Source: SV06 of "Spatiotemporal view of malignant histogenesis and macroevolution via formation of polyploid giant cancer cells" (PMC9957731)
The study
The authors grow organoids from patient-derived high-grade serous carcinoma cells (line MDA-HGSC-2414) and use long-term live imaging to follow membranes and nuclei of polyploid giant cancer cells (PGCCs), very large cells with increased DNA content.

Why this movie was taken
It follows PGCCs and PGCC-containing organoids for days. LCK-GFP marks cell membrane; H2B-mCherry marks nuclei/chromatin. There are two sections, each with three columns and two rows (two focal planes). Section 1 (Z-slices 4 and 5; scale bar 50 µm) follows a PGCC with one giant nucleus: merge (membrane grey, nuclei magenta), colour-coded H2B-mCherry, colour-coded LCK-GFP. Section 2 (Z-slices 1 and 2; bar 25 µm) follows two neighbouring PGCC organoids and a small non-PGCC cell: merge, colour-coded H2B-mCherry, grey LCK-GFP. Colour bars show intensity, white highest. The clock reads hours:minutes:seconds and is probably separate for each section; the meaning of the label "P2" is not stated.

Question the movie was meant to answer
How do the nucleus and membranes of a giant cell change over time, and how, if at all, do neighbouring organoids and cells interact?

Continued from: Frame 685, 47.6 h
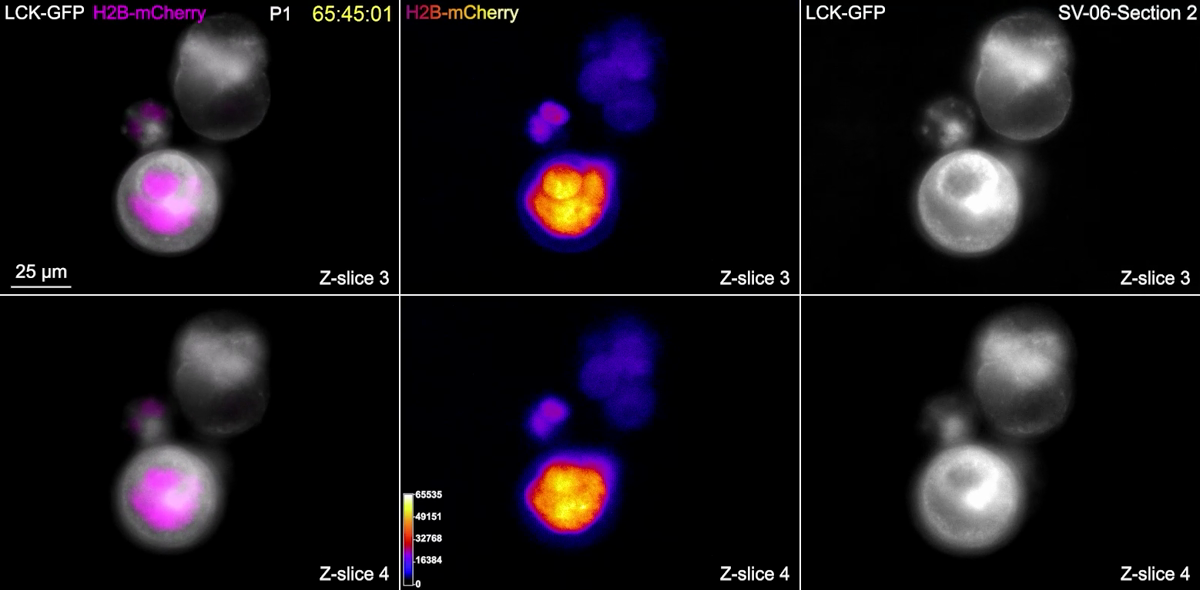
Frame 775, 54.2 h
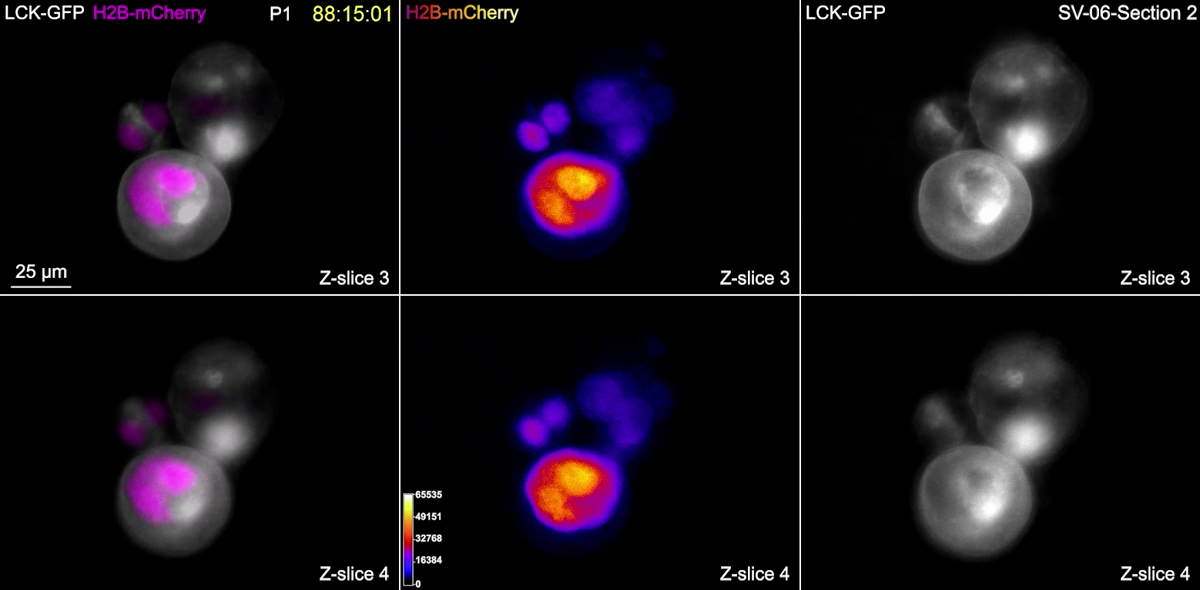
The clearest change is inside the lower PGCC organoid, which now looks like a cell within a cell. LCK-GFP around its inner round nucleus sharpens from a diffuse rim into a thin, nearly closed contour by about 80:45–84:45, enclosing that nucleus and the saturated membrane pool, while the larger chromatin mass lies outside, pushed toward one flank. In entosis the host nucleus is typically bent into such a crescent around the inner cell (PMC10907354), so this strengthens that reading. A nucleus rebuilt after the branched mitosis and wrapped in internal membrane, or a deep membrane fold, could look similar. The contour is less distinct by 88:15, but both chromatin masses persist, so the inner cell shows no obvious degradation or release.

The upper organoid rounds up again by 69:45 and presses against its neighbour. Its LCK-GFP pool compacts until about 80:45, then fades as another brightens beside the contact, together with a weak H2B-mCherry patch. Membrane trafficking could do this, but earlier haze and the accompanying chromatin suggest a nucleus-containing part rotating into focus. The lower organoid's outline stays continuous, favouring adhesion over fusion.

The daughter cells remain paired across a straight LCK-GFP partition with their nuclei farther apart, consistent with completed cytokinesis and retained adhesion.

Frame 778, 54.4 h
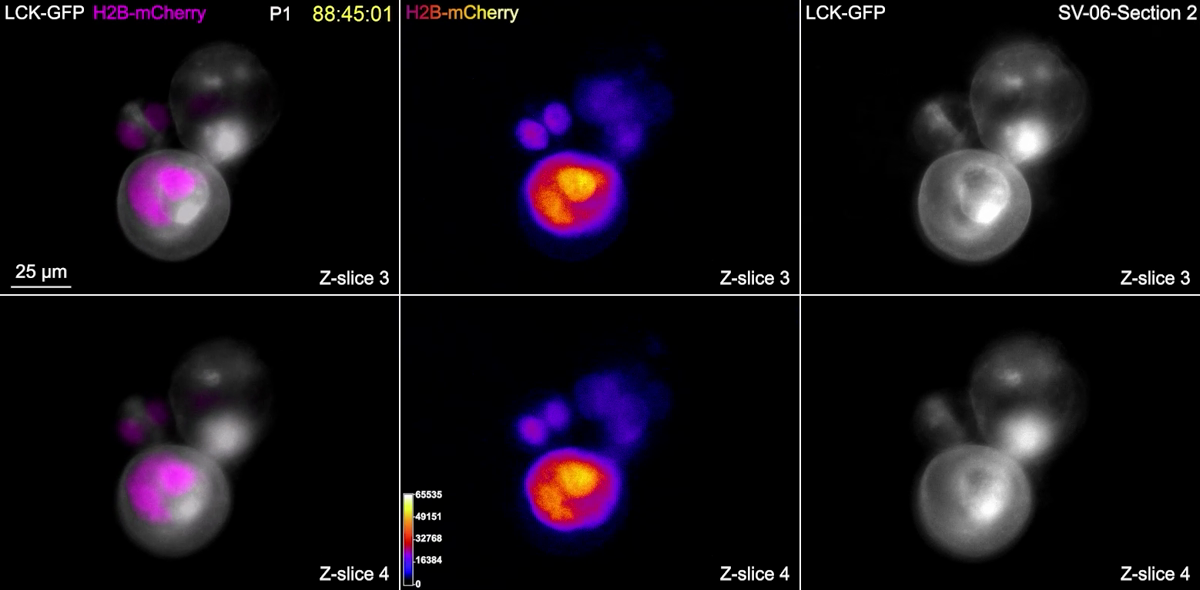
The organoids and the daughter pair hold their arrangement over this half hour by the clock, with no visible fusion, division or release of the possible inner cell. In the lower PGCC organoid, the LCK-GFP contour around the inner round nucleus and membrane pool is again readable in slice 3. Its blurring at 88:15 was therefore probably a small focus or tilt change, not membrane breakdown. Both chromatin masses keep their shape and H2B-mCherry level, so if this is entosis, the inner cell is still intact; a deep membrane fold in one multinucleated cell remains possible.

The upper organoid's LCK-GFP pool stays beside the contact, and its neighbour's outline remains continuous there, which still favours adhesion over merging. The daughters keep their LCK-GFP partition and separate interphase nuclei. Such stability suggests that the larger rearrangements seen earlier take hours, although half an hour is too short to exclude slow exchange.

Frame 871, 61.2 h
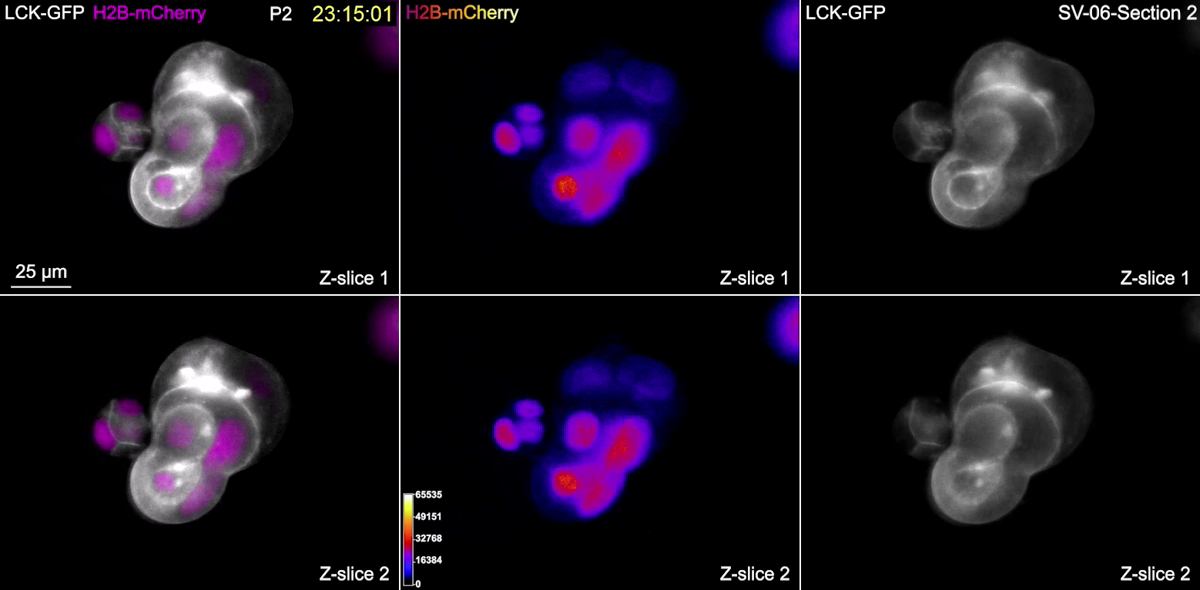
The lower PGCC organoid loses one ringed inner nucleus, then opens into several membrane-bound lobes and pushes into its neighbour. The matching arrangement suggests P2 is a second recording of the same organoids, after an unknown gap. Its inner nucleus, inside an LCK-GFP ring, turns patchy at 15:15; at 15:45 the ring breaks up into bright, irregular membrane, and the chromatin shrinks to a small remnant and is gone from both slices by 17:15. Death of an enclosed cell is the likelier reading; entry into mitosis or movement out of depth remains possible. A small second ring beside the bright membrane enlarges and by 20:15 surrounds another nucleus, so the ring seen at 23:15 is a different one.

From about 16:00 a smooth lobe indents the upper organoid, and by 23:15 LCK-GFP outlines rounded compartments while H2B-mCherry resolves into about four masses, probably previously packed nuclei or cells spreading out. The upper organoid wraps the invading lobe like a cup, its two dim nuclei displaced away from it. A bright LCK-GFP arc persists at the interface and H2B-mCherry levels stay distinct, favouring invagination or early engulfment over fusion.

The attached small cells enter mitosis nearly together: one has a metaphase plate at 6:45, and the other scattered condensed chromosomes by 7:15. By 8:45 three nuclei lie between branching LCK-GFP partitions; a fourth may be hidden in depth.

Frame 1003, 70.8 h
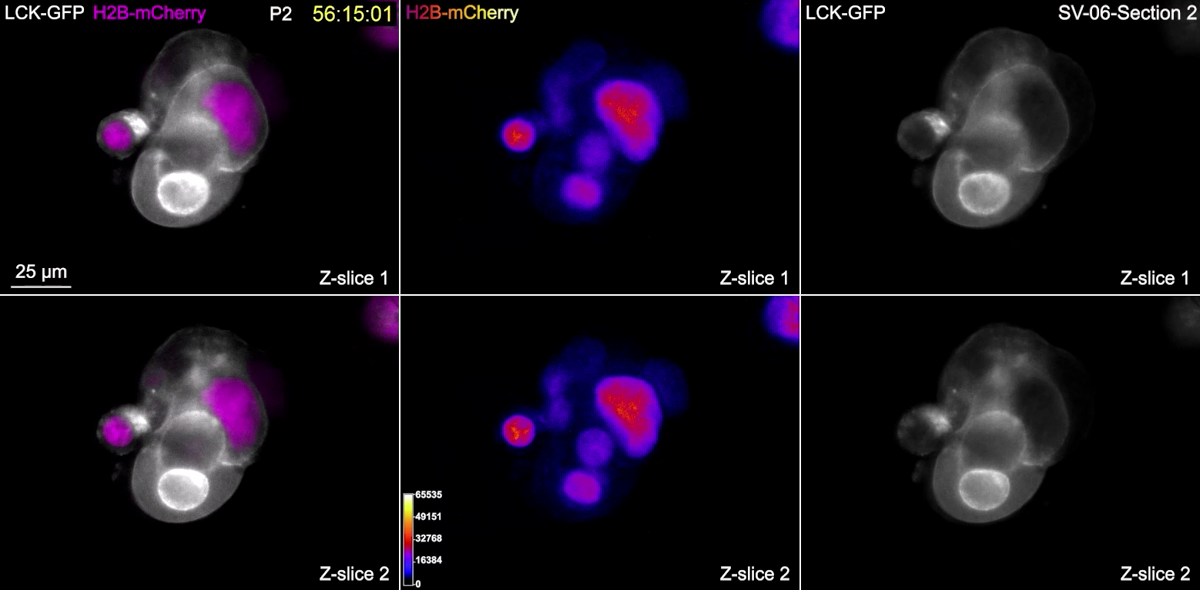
The lower PGCC organoid moves its largest chromatin mass into the lobe invading its neighbour. Between 23:15 and 28:45 the elongated mass beside the inner cell disappears and the lobe's mass becomes larger and brighter; it then stays one broad, undivided nucleus. Two of the four masses I counted were therefore probably parts of one nucleus squeezing through a neck, although two nuclei could have joined. The lobe expands until it nearly spans the upper organoid, whose dim nuclei are pushed to its flanks and whose LCK-GFP pool fades after 39:45. Distinct H2B-mCherry levels and remaining membrane contours still favour invagination over fusion.

The inner LCK-GFP ring brightens and closes around a persisting nucleus, strengthening the cell-within-a-cell reading without showing degradation.

The small-cell cluster loses nuclei from view from about 45:15. An LCK-GFP-bounded body appears between it and the upper organoid, then faint H2B-mCherry patches along that organoid's flank. One or more small cells may be joining it, but depth hides whether any entered. The remaining bright nucleus rounds up behind an LCK-GFP cap facing the organoid.

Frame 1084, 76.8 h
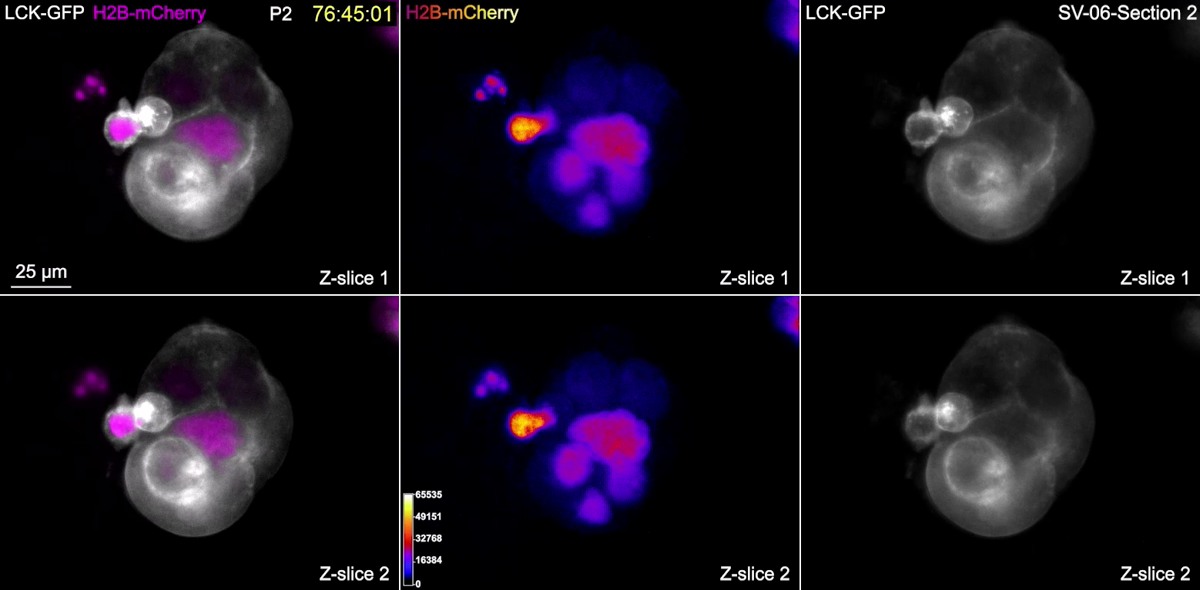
The invasion of the upper organoid reverses. From 59:45 the lower PGCC organoid's giant nucleus withdraws toward the interface, and by 69:45 the upper organoid's two dim nuclei sit side by side again. A thin LCK-GFP boundary and unmixed H2B-mCherry levels argue that the lobe had invaginated without fusing.

Within the lower organoid, the ringed inner nucleus stays smooth until 68:15. At 68:45 several uneven clumps form inside its outline, and by 69:15 it is two unequal condensed masses while the LCK-GFP ring collapses. They stay condensed until about 71:15, then fade into a weak, nucleus-sized patch. With no plate seen, and condensation lasting about two hours, death of the inner cell fits better than mitosis, although 30-minute steps could miss a plate and the later patch could be re-formed or neighbouring chromatin. A second LCK-GFP ring enlarges nearby from about 58:45, and further nuclei resolve, so the organoid looks multicompartmented.

Outside, a dim nucleus between the small cell and organoid disappears by 69:15, just as fragmented chromatin appears beyond that cell; it persists to the end and is probably apoptotic debris, though its source is uncertain. From 72:15 an LCK-GFP-bounded sphere grows beside the surviving small cell to about 14 µm, and the cell's LCK-GFP cap moves into it. By 76:45 that cell's nucleus tapers toward the sphere, perhaps entering a bleb or narrow neck.

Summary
These giant cells and organoids remodel over hours to days, and a giant nucleus can either deform without dividing or enter an abnormal mitosis. In Section 1, the giant cell blebbed within an hour and became an hourglass by 8:00. By 19:00 most chromatin had gathered in one lobe, with a thin neck through the waist, but by 29:00 the nucleus had spread back across both lobes. One cortex was ragged by 61:00, and the cell remained undivided at 88:30.

In Section 2 (P1), a small cell approached the lower organoid by 27:15 and probably attached by 32:45. The organoid's main chromatin condensed at 40:45, formed a branched plate until 42:45 and rebuilt several nuclei by 43:45, then the organoid rounded up again. A small cell beside it divided by ordinary mitosis at 54:45–55:45. The organoids were in contact by 69:45. In P2, apparently the same group after an unknown gap, small cells were in mitosis at 6:45–8:15. One ringed inner nucleus was lost at 15:15–17:15. The lower organoid became lobed by 23:15, had pushed its largest nucleus into its neighbour by 28:45, and withdrew it from 59:45. A second ringed nucleus broke into condensed masses at 68:45–69:15; fragmented chromatin also appeared outside.

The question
Partly answered. Section 1 clearly shows a giant nucleus constricting and recovering without visible mitosis or completed division (0:00, 19:00, 29:00, 88:30), while the membrane blebs, lobes and becomes polarised. Section 2 shows that PGCC chromatin can also enter a branched, probably multipolar mitosis without clean separation (P1, 40:45–49:15). Between organoids there is contact (P1, 69:45–88:45), then deep, reversible invagination (P2, 16:00–76:45). Persistent LCK-GFP boundaries and distinct H2B-mCherry levels argue against wholesale fusion, but cannot exclude small-scale exchange. Small cells adhere and divide beside the organoids; whether any entered is unresolved. Two focal planes, the P1–P2 gap and few cells leave lineage, mechanism and generality open.

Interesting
First, the Section 1 nucleus almost split, then recovered. This could be failed amitotic budding or simple squeezing through a contractile waist. I am confident in the shape reversal, not the cause. Myosin inhibition with lamin and DNA-damage reporters would separate these.

Second, the lower organoid's three-armed plate (P1, 41:15–42:45) shows that a giant cell still condensed and realigned its chromosomes, while a nucleus on its flank stayed decondensed. Confidence is high for mitosis and moderate for multipolarity and failed cytokinesis. Spindle and centrosome markers with full-depth imaging would test it.

Third, LCK-GFP rings enclose nuclei inside the lower organoid (P1, 84:45; P2, to 15:15 and 20:15–68:15). Two such rings collapsed as their chromatin condensed or shrank (P2, 15:45 and 69:15). Death of cells inside a host fits best, but mitosis, membrane folds or rotation could mimic parts of it. Confidence is moderate for enclosure and low to moderate for death. Mixing differently coloured cells, with full-depth imaging and caspase and lysosome markers, would test it.

